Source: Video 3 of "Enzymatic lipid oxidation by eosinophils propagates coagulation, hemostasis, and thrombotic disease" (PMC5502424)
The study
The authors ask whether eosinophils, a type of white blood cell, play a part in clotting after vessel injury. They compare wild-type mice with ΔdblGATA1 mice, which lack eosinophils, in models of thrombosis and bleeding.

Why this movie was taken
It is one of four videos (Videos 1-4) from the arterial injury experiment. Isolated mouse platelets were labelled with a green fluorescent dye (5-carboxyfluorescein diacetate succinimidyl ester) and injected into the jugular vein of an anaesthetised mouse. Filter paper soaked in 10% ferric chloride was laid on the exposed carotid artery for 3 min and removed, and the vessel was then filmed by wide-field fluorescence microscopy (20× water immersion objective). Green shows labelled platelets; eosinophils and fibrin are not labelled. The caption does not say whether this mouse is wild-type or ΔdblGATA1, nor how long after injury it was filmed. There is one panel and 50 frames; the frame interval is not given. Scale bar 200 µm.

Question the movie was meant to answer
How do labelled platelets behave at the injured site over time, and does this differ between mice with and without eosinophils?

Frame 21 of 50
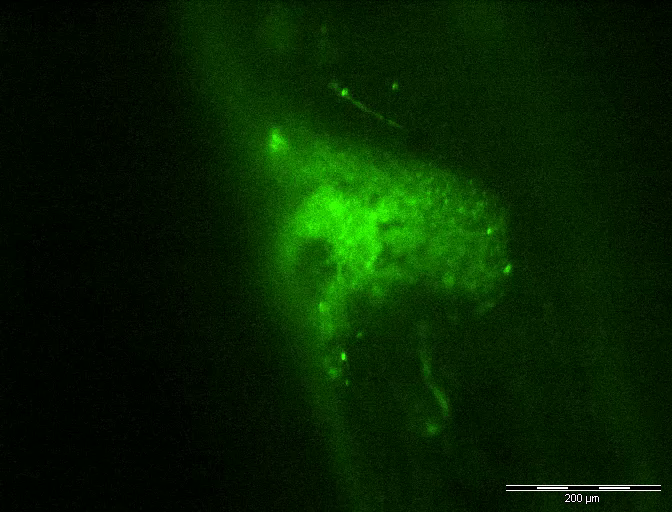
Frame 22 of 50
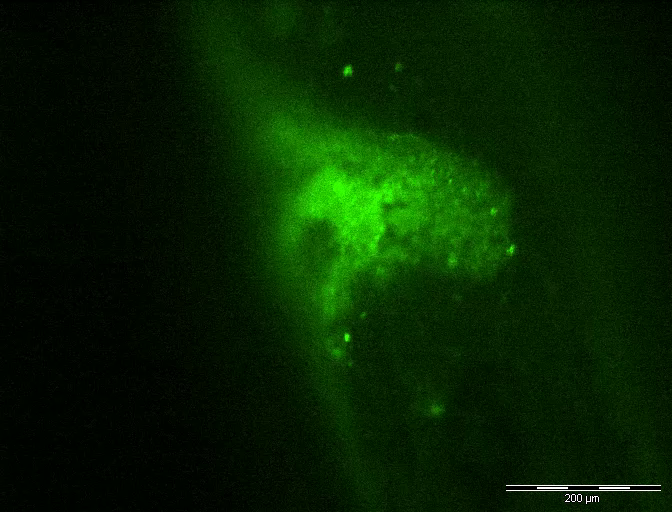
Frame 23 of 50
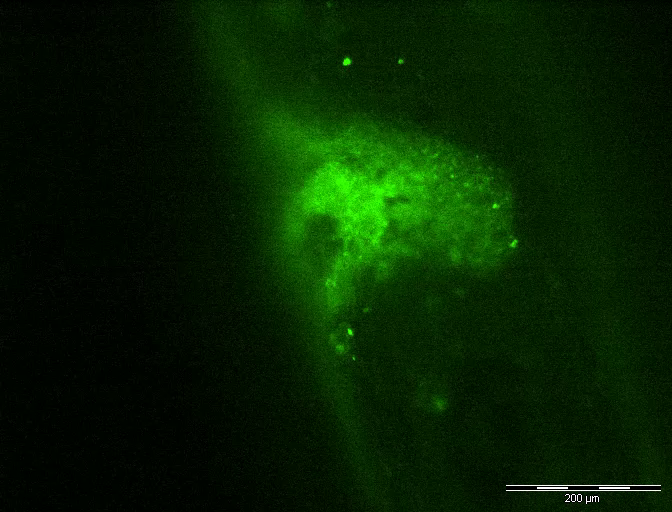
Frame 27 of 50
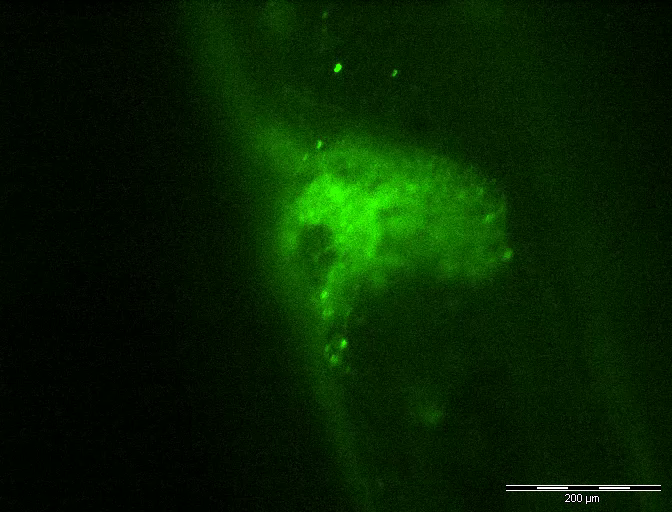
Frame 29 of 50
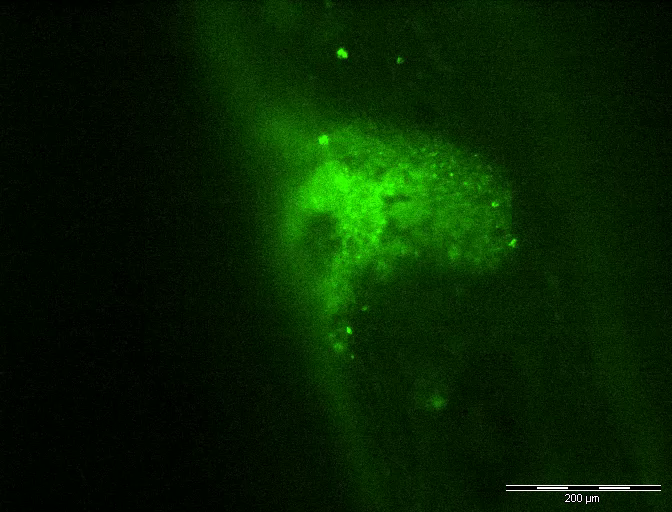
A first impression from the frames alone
Late-arriving platelet clumps travel along the thrombus surface toward the near wall, then are lost. Seen: one clump appears on the shoulder at frame 19, moves toward the near-wall corner with larger steps each frame (about 24, then 47 µm) and is gone by frame 22. A second appears at frame 26, first moves the same way, slows from about 20 to 3 µm per frame, then jumps back about 13 µm, reverses again and is absent from frame 37. The tracks crossing this lumen (frames 21, 22, 24) lie oblique to the vessel and roughly parallel to the shoulder. Inference: a slow recirculation cell in the corner may deliver clumps to the clot surface without fixing them. Established: disturbed flow and short-lived bonds can both give stop-and-go movement. The unusual part is that two separate arrivals share the initial direction, toward the wall corner and not toward the open side at the free tip.

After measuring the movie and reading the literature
Platelet clumps briefly ride a clot's surface
In one injured mouse carotid artery, four small bodies of labelled platelets near a clot all first moved toward the same vessel wall, and two of them then lingered for 12 to 14 frames before disappearing; whether swirling blood or weak sticking caused this was not tested.

The test that would decide the cause, a flow map with known direction, cannot be run on these files. The methods give no frame interval or exposure, streak polarity is unknown and depth is unresolved. What follows is therefore a description of movement, with mechanism inferred.

Five minutes after ferric chloride injury, this eosinophil-deficient mouse's carotid (genotype and time from the supplement) holds a platelet thrombus projecting from one wall. Breathing shifts the field by up to 40 µm every 6-7 frames. With the thrombus registered, residual motion is 0.3 pixel or less and a lumen speck stays fixed for all 50 frames, so the clumps' main movements are real.

Four bodies could be linked across frames, in three arrivals. All four first moved toward the near wall; only two also moved up the vessel. Clump 1 took steps of 25 and 49 µm and was gone by frame 22. Its fainter companion moved the same way for one weak link. Clump 2 entered at frame 25, moved 20 µm, and slowed to 2.6 µm per frame. It then jumped back 13 µm and disappeared after frame 36. A lumen clump crept 37 µm left and up during frames 17-30. An automatic linker recovers the two long tracks; clump 1's fast track rests on manual linking.

Several measurements trim the first reader's account. From frame 26 clump 2 went into the clot and ended about 13 µm farther from the wall. Steps were 19-29° off the shoulder's slope, so 'along the surface' may partly be projection over a domed clot. Clump 2 was dim at both reversals, so focus or tumbling may contribute. Loss cannot be told from leaving focus.

If blood runs from top to bottom, as the clot's tail and streaks round its tip suggest, the shared direction fits an eddy in the upstream corner, with brief adhesion explaining the holds. No body completed a circuit, and three arrivals agreeing by chance is 1 in 4.

Video 1 (wild type, same time) has one clump that creeps for seven frames and leaves, so eosinophil absence is not needed for that part. Videos 2 and 4 do not test it, and no other movie tests direction.

Figure 2G plots occlusion times only. The nearest opened paper, PMC3788741, has stagnation zones beside a thrombus; PMC6763557 describes eddies and loose surface adhesion. What remains new is a small set of tracks in one vessel.

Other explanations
1. Adhesion slipping or peeling under one-way flow, no eddy: fits clump 2's slowing and the lumen clump's slow creep if flow has that sense; does not explain upstream creep if flow is top to bottom. About 30%.
2. Main flow bottom to top, so left-and-up motion is ordinary transport: for, upward motion of 2 of 4 bodies; against, clot tail below and motion along the clot face opposite to a simple wake. About 20%.
3. Out-of-plane passage over a domed clot, seen in projection: fits steps 19-29° off the shoulder and size/blur changes; depth is unresolved. About 20%, and it can coexist with the others.
4. Different bodies linked as one: possible at f20-21, f19-20 (companion) and f30-31; unlikely within f25-30 and f32-34. About 15% for at least one of the main links.
5. Breathing or focus drift as the whole cause: rejected for the main steps; may contribute at f31 and f35. About 5%.
6. Eosinophil lack causing poor fixation: untested; one mutant and one WT movie at 5 min both show a creeping clump that leaves. About 5%.

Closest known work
Nearest: PMC3788741 (opened), simulated flow round an arteriolar thrombus compared with in vivo platelet paths; stagnation zones directly upstream and downstream, with earlier in vivo reports cited. Same: slow zone beside a thrombus. Differs: arteriole, simulation, single platelets. Left as new: frame-by-frame tracks of four bodies in one mouse carotid, with a shared first direction.
PMC6763557 (opened): review stating that existing thrombi cause eddies and recirculation, and that platelets on a thrombus surface adhere loosely and translocate. Same: both proposed ingredients. Differs: no clump tracks.
PMC12581891 (opened): vortices behind a stenosis in a chip correlate with aggregation. Differs: downstream, in vitro.
PMC5576334 (opened): carotid injury in DiYF mice; loose thrombi wash away. Differs: pieces of 100 µm or more, genotype effect.
PMC2853564 (search listing only): P2Y12 and thrombus stability on ruptured plaques.

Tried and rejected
Breathing motion as the full cause (registration and fixed specks; rejected for main steps). Speck at (311,146) as a clump: fixed body, visible when in focus. Flow direction from Video 4 streaks: no unambiguous pairs. Automatic linking in all four movies: recovers the two long Video 3 tracks and one Video 1 track; not clump 1, whose steps are near or above its 25 px limit and whose track is short, so that one rests on manual linking. Dropped from my earlier draft: that four bodies all went 'to the wall, then up the wall' (only 2 of 4 went up). Ten literature searches found no paper tracking clumps in a corner eddy at a thrombus in vivo.

